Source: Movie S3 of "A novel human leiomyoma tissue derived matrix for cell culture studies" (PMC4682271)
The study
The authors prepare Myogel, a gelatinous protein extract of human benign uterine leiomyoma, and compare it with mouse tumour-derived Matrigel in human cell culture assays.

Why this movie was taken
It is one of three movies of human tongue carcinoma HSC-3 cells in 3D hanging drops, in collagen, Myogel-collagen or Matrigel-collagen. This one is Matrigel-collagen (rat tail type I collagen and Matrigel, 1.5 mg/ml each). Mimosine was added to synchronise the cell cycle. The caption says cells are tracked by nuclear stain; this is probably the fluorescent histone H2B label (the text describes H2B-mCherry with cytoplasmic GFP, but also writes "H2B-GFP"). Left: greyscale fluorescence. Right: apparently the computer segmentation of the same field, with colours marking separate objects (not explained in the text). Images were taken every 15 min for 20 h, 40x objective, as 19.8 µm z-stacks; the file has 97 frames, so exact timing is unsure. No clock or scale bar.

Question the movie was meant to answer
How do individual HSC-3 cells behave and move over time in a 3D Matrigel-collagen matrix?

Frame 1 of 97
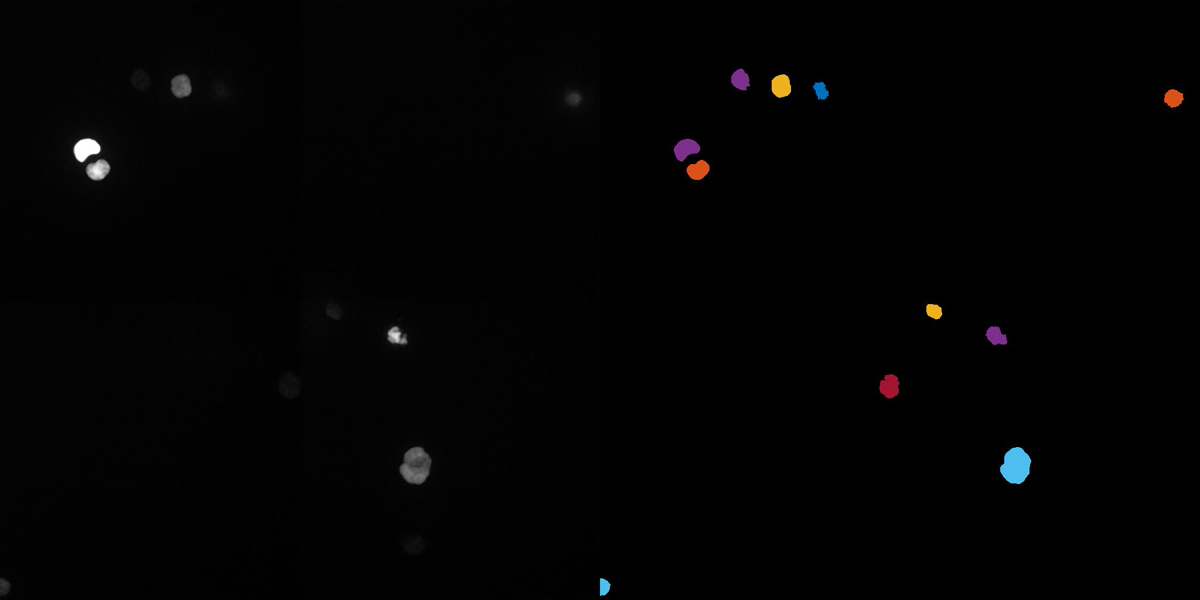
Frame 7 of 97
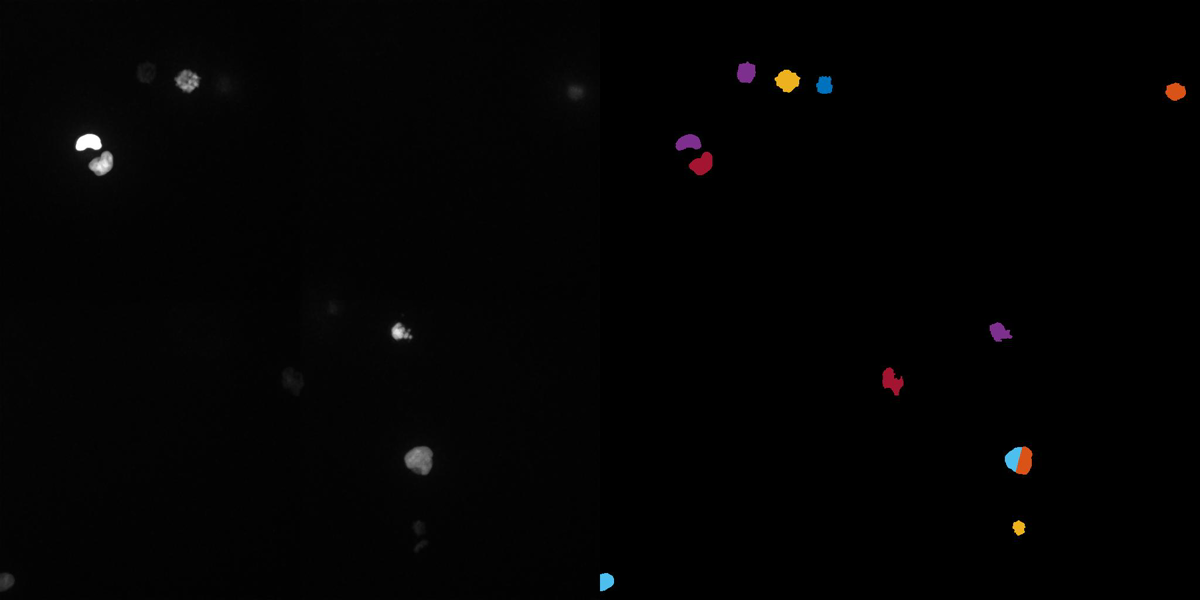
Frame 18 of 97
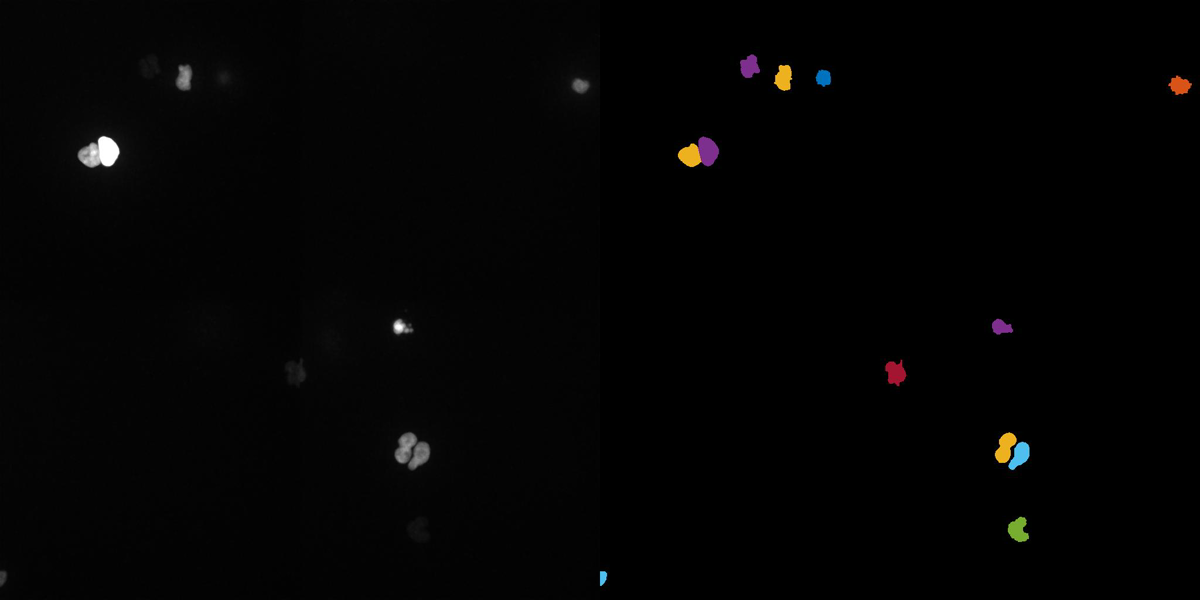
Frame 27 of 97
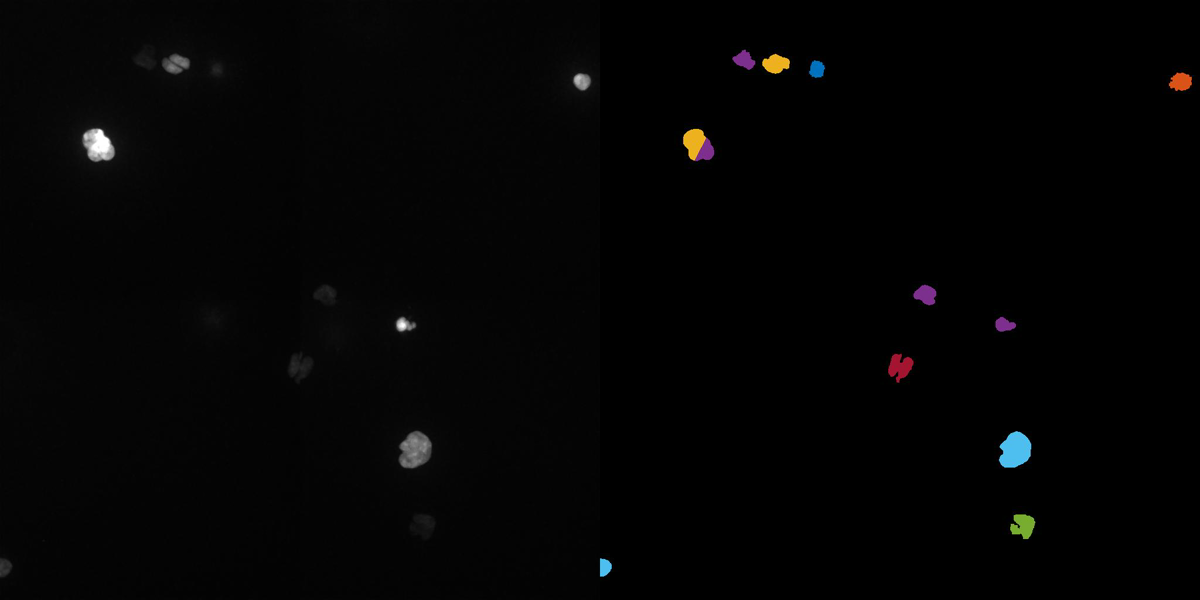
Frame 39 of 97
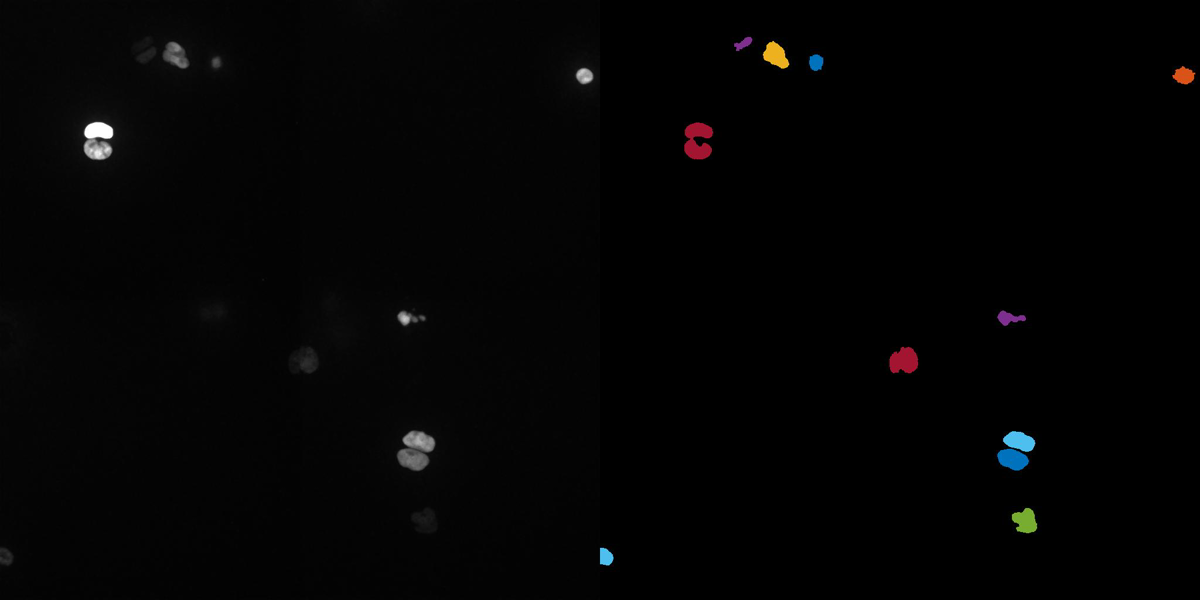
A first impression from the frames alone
An invasive carcinoma pair orbits persistently in place, up to about a quarter turn per frame. Seen: the brighter nucleus passes right round its partner in frames 1-7 and steps left, below, right, above in frames 40-43, while the pair barely changes place. Established: paired and acinar rotation in 3D is best known from non-malignant epithelial cells, and sustained coherent rotation has been reported as lost in some malignant breast cells. Inference: HSC-3 pairs may keep enough adhesion and shared polarity to rotate instead of invading. The background does not mention rotation. The companion collagen and Myogel-collagen movies also show sister nuclei changing places, so this is not clearly specific to Matrigel.

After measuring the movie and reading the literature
Two touching tongue-cancer cells circle each other
In a 3D gel, two touching tongue-cancer nuclei, most likely of two cells, circled each other about once every 1 to 1.5 hours in one direction for at least 8 hours, and one of four pairs measured in a gel without Matrigel also kept turning one way.

What cannot be tested comes first: there is no membrane channel, no faster imaging, no adhesion or motor block and no invasion readout, so cause and any trade-off with invasion stay open. Only 2 of 7 pairs measured show persistent one-way turning.

The bright pair is nevertheless clear. One nucleus saturates and its partner does not. In frames 17-55 the line joining them turned counter-clockwise in 27 of 27 measurable steps, median 86 degrees; no shuffle of the angles matched this. Dropping three steps too large to sign leaves 24 of 24. In frames 46-78, when angles are often lost, the bright nucleus comes and goes every 5.8 frames (p 0.005), as a tilted orbit would give. The same test in frames 22-46 is not significant (p 0.09). A turn takes about 1-1.5 h, and signed turning covers about 8-9.5 h. Frames 1-16 run clockwise in 12 of 13 steps, or 8 of 9 unambiguous ones, so the pair probably reversed once. The pair's slow shift matches that of a lone nucleus across the field: it turns in place while the field drifts.

The best explanation is two adherent cells orbiting each other. That there are two cells is inferred from their lasting difference in histone brightness. A neighbouring doublet is shown to be two cells by its separate mitoses, but its own rotation direction is unreadable. The dim partner may hide a third nucleus.

Rotation is not Matrigel-specific. In collagen, one of four pairs turned the same way in 20 of 22 axis steps (shuffle p below 0.001); three pairs did not keep a direction. The Myogel pair changed axis fast without a readable direction. I chose pairs by eye, so 2 of 7 is not a frequency.

The source paper does not report it. It says movement was similar between gels, Figure S2 plots mean nuclear speed only, and tracking assumed Brownian motion. Orbiting adds to nuclear speed without net travel, so it may contribute to that plot; this is an inference.

The nearest opened paper reports that malignant breast doublets rotate coherently more often after compression, and treats rotation as a non-malignant trait. Colon carcinoma clusters rotate in 2D. What is left as new is small: tongue carcinoma doublets rotating without deliberate reversion, one of them in plain collagen. Two older key papers could not be opened. I score it as a new case of a known kind.

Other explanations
1. Random back-and-forth swapping: rejected for the bright pair (27 of 27) and the collagen centre pair (20 of 22). Not rejected for the other five: lower Matrigel 8/9, Myogel 10/14, collagen 15/18, 9/16 and 15/7 (positive/negative; shuffle p 0.26-0.54). About 3% for the bright pair.
2. Two nuclei turning in one binucleate or stationary cell: argued against by the lasting brightness difference; excluded only for the neighbouring doublet. About 12% for the bright pair.
3. Passive torque from flow, gel or stage: a slow common drift exists, but it is translation of under 1 px per frame; pairs in the same collagen field do not turn together. About 2%.
4. Aliasing of faster rotation in the opposite sense: needs about 270 deg per frame; rotation would still be persistent. About 3%.
5. A third nucleus or small cluster: the dim partner often looks two-lobed and at times double. Cannot be excluded; it would change 'pair' to 'cluster', not the orbit.

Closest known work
Nearest opened: PMC5862525 (Ricca 2018). Breast-cell doublets in laminin-rich gel: says non-malignant cells rotate coherently in small clusters, malignant cells do not unless reverted; compression raises the fraction of malignant T4-2 doublets that rotate. It reports a fold change over uncompressed doublets, so some uncompressed malignant doublets presumably rotate. Same: two-cell rotation of malignant epithelial cells in 3D. Different, and all that is left as new: tongue carcinoma, no deliberate reverting treatment (mimosine was present), and an example in plain collagen.
PMC9943890 (opened): T84 colon carcinoma clusters rotate spontaneously; 2D, larger groups.
PMC4686989 (opened): model of coherent rotation under confinement; theory.
PMC3277511 and PMC3538193 (thought to be Tanner 2012 and Wang 2013): not available; Tanner's claim is taken from PMC5862525.
Ten searches found no report of rotating oral carcinoma pairs, but the search is limited to titles and abstracts of open papers.

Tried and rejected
- Lower Matrigel doublet, period from projected area: no clear peak; solidity autocorrelation -0.57 at lag 1, +0.34 at lag 2, compatible with about 90 deg per frame but direction unreadable; axis steps 8/9.
- Collagen pairs x535 (median step 11 deg), x470 (31 deg), x158 (21 deg) and Myogel pair (51 deg): no significant one-way turning. The same measurement does find the collagen centre pair.
- Brightness period in frames 22-46: not significant (p 0.09).
- First draft said the stage is still; corrected: slow common drift.
- First draft said turning lasted most of a day; narrowed to 8-9.5 h signed.
- Matrigel-specificity: rejected.

